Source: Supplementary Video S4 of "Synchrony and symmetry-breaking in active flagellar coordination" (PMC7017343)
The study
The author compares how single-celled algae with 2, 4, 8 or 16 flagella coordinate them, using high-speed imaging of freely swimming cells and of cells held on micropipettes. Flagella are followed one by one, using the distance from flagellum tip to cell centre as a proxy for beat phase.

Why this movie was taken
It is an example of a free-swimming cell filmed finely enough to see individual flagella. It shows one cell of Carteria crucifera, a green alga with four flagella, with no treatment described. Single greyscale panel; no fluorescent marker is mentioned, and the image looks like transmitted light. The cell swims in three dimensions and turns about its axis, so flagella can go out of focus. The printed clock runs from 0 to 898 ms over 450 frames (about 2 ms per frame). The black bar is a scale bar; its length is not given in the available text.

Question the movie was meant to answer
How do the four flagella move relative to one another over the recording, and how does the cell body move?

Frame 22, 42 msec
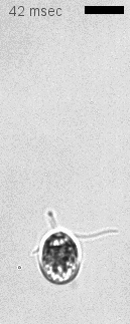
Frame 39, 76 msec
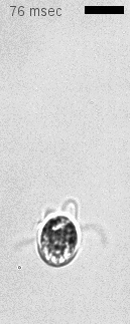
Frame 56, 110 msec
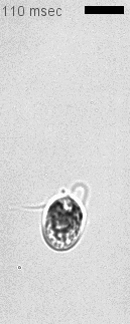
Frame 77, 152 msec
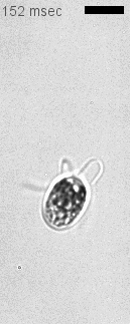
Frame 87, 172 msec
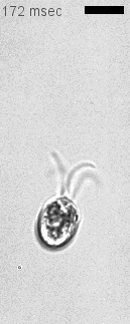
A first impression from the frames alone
Body roll and the rotary stroke sequence appear to run in the same sense around the cell. Seen: on the sharply focused face, successive flagella drift from one flank over the apex to the other (upright at 24, leaning by 42-50 ms; upright at 780, lateral by 820 ms). In the earlier ordering, the sharp flagella stroke in that same direction across that face (66 then 72 ms; 820 then 826 ms). Inference: both senses are read on one face, so they can be compared even though absolute handedness is unknown, and they agree. The stroke wave goes round about every 20 ms and the body turns far more slowly, about a third of a second. Co-rotation could be a coincidence of stroke-plane tilt, or the gallop's direction could contribute to roll torque. The notes report the two facts separately and never connect them.

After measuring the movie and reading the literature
One Carteria cell: strokes and roll share direction
In one filmed four-flagellate algal cell, the order in which the flagella stroke and the slow spin of the body go round the cell in the same sense, a relation the same paper already states for an eight-flagellate alga.

Two tests come first because they could not be completed. There is no second Carteria movie, so this is one cell. And nothing here tests cause: stroke tilt was not measured, and an independent roll reading from body texture failed, with opposite ends of the cell drifting oppositely at low correlation.

What can be seen is this. Carteria crucifera swims with four flagella stroking in turn at about 50 Hz while the body turns slowly. I unwrapped the image around the apex and followed flagella relative to the body axis. In 5 of 5 passages, two before the reversal and three after, the apical flagellum moves from image right to left over successive beats; 13 of 15 steps go left, one is zero and one goes right by two degrees. A full turn would take roughly 0.3 s; the movie holds about half a turn before and 0.8 turn after.

The stroke order was read by eye in seven beats with near and far flagella visible. Near-right strokes before near-left in 7 of 7. Far-right strokes before near-right in 6 of 7, often by only one or two frames; in frames 322-328 the two cannot be separated. The roll carries far-right to near-right to near-left, so strokes and roll go the same way. Automated lags are noisier: 15 of 23 beats place the apical stroke 1-4 frames after the right one, two are ties and six do not fit.

The comparison does not need to know which face is nearer the lens, because both senses are read from one ring of flagella. It does need each flagellum to be the same one from beat to beat, which is inferred from steps mostly far smaller than the 90-degree spacing.

The nearest known result is in the source paper itself, which says that phase order in Pyramimonas octopus propagates "in the same sense as the about-axis rotation". My reading of its end-on movie agrees. For this Carteria cell the paper plots four flagella (Figure 3a) but no roll, and I found no statement about the two senses.

Roll can come from nonplanar strokes alone, as in Chlamydomonas; a simulation also lets a wave round the body add spin. One cell cannot choose between them, nor show that the agreement is more than chance between two possible senses. The observation stands for this cell as a new instance of a reported relation, of modest interest.

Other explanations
1. Flagella swapped between beats, so the drift is a stroboscopic alias: about 4%. Most steps are 6-28 deg (one is 38) against 90 deg spacing; the alias needs roughly 50-80 deg rightward per beat. Identity was not marked independently.
2. Rocking or pitching mistaken for roll: about 3%. Angles were taken from the body axis and new flagella keep arriving from the right; texture could not exclude it.
3. Stroke order misread through blur or projection: about 6%. 7 of 7 and 6 of 7 beats agree, but lags are 1-3 frames and the automated lags are noisy.
4. The gallop contributes appreciably to the roll: about 25%, untested. A simulation allows it; nothing in this movie separates it from stroke tilt.
5. Agreement in this cell is chance: cannot be judged from one cell, since two senses agree half the time by chance.

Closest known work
PMC7017343 (opened; the source) is nearest: it states that phase order and axial rotation share a sense in P. octopus. Same relation; different species, flagellum number and gait. What is left as new is the same reading in one galloping Carteria cell.
PMC8187229 (opened, passages): simulated swimmers with 5-60 cilia; a wave round the body adds spin, and the opposite wave handedness spins the other way. A model, not a quadriflagellate.
PMC7617974 (opened, passages): Chlamydomonas roll comes from nonplanar beating; no rotary gait.
PMC7616082 (opened, passages): P. octopus spins about its long axis; no link to phase order in the passages read.
PMC5070036 (abstract only): Volvox rotates because of an azimuthal offset of the beat.
Reference 15 of the source (multiflagellate gaits) was not found by search, so an earlier Carteria statement cannot be excluded.

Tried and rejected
Body-texture cross-correlation for roll sense: contradictory between ends and windows. Body kymographs: dominated by wobble and halo changes. Automated flank-to-apex lags: 15 of 23 in the expected range, 2 ties, 6 not, so kept only as weak support. Stroke count at a fixed flank versus per flagellum (co-rotation should raise the flank count): left-flank interval 9.27 frames over 15 intervals, frames 301-440, but the per-flagellum period (about 9-11 frames) is too imprecise and the right flank has split and missed peaks, so no verdict. Roll during the reversal: no reliable sense. P. octopus SV9 as control: strokes shift -48 deg at lags of 4-6 frames in 3 of 3 windows; body shift -14 to -16 deg at lag 20 in 3 of 3, but other lags give +32 (15) and +66 to +72 (30) because the pattern repeats, so its roll sense rests also on the continuous bands seen in the kymograph.

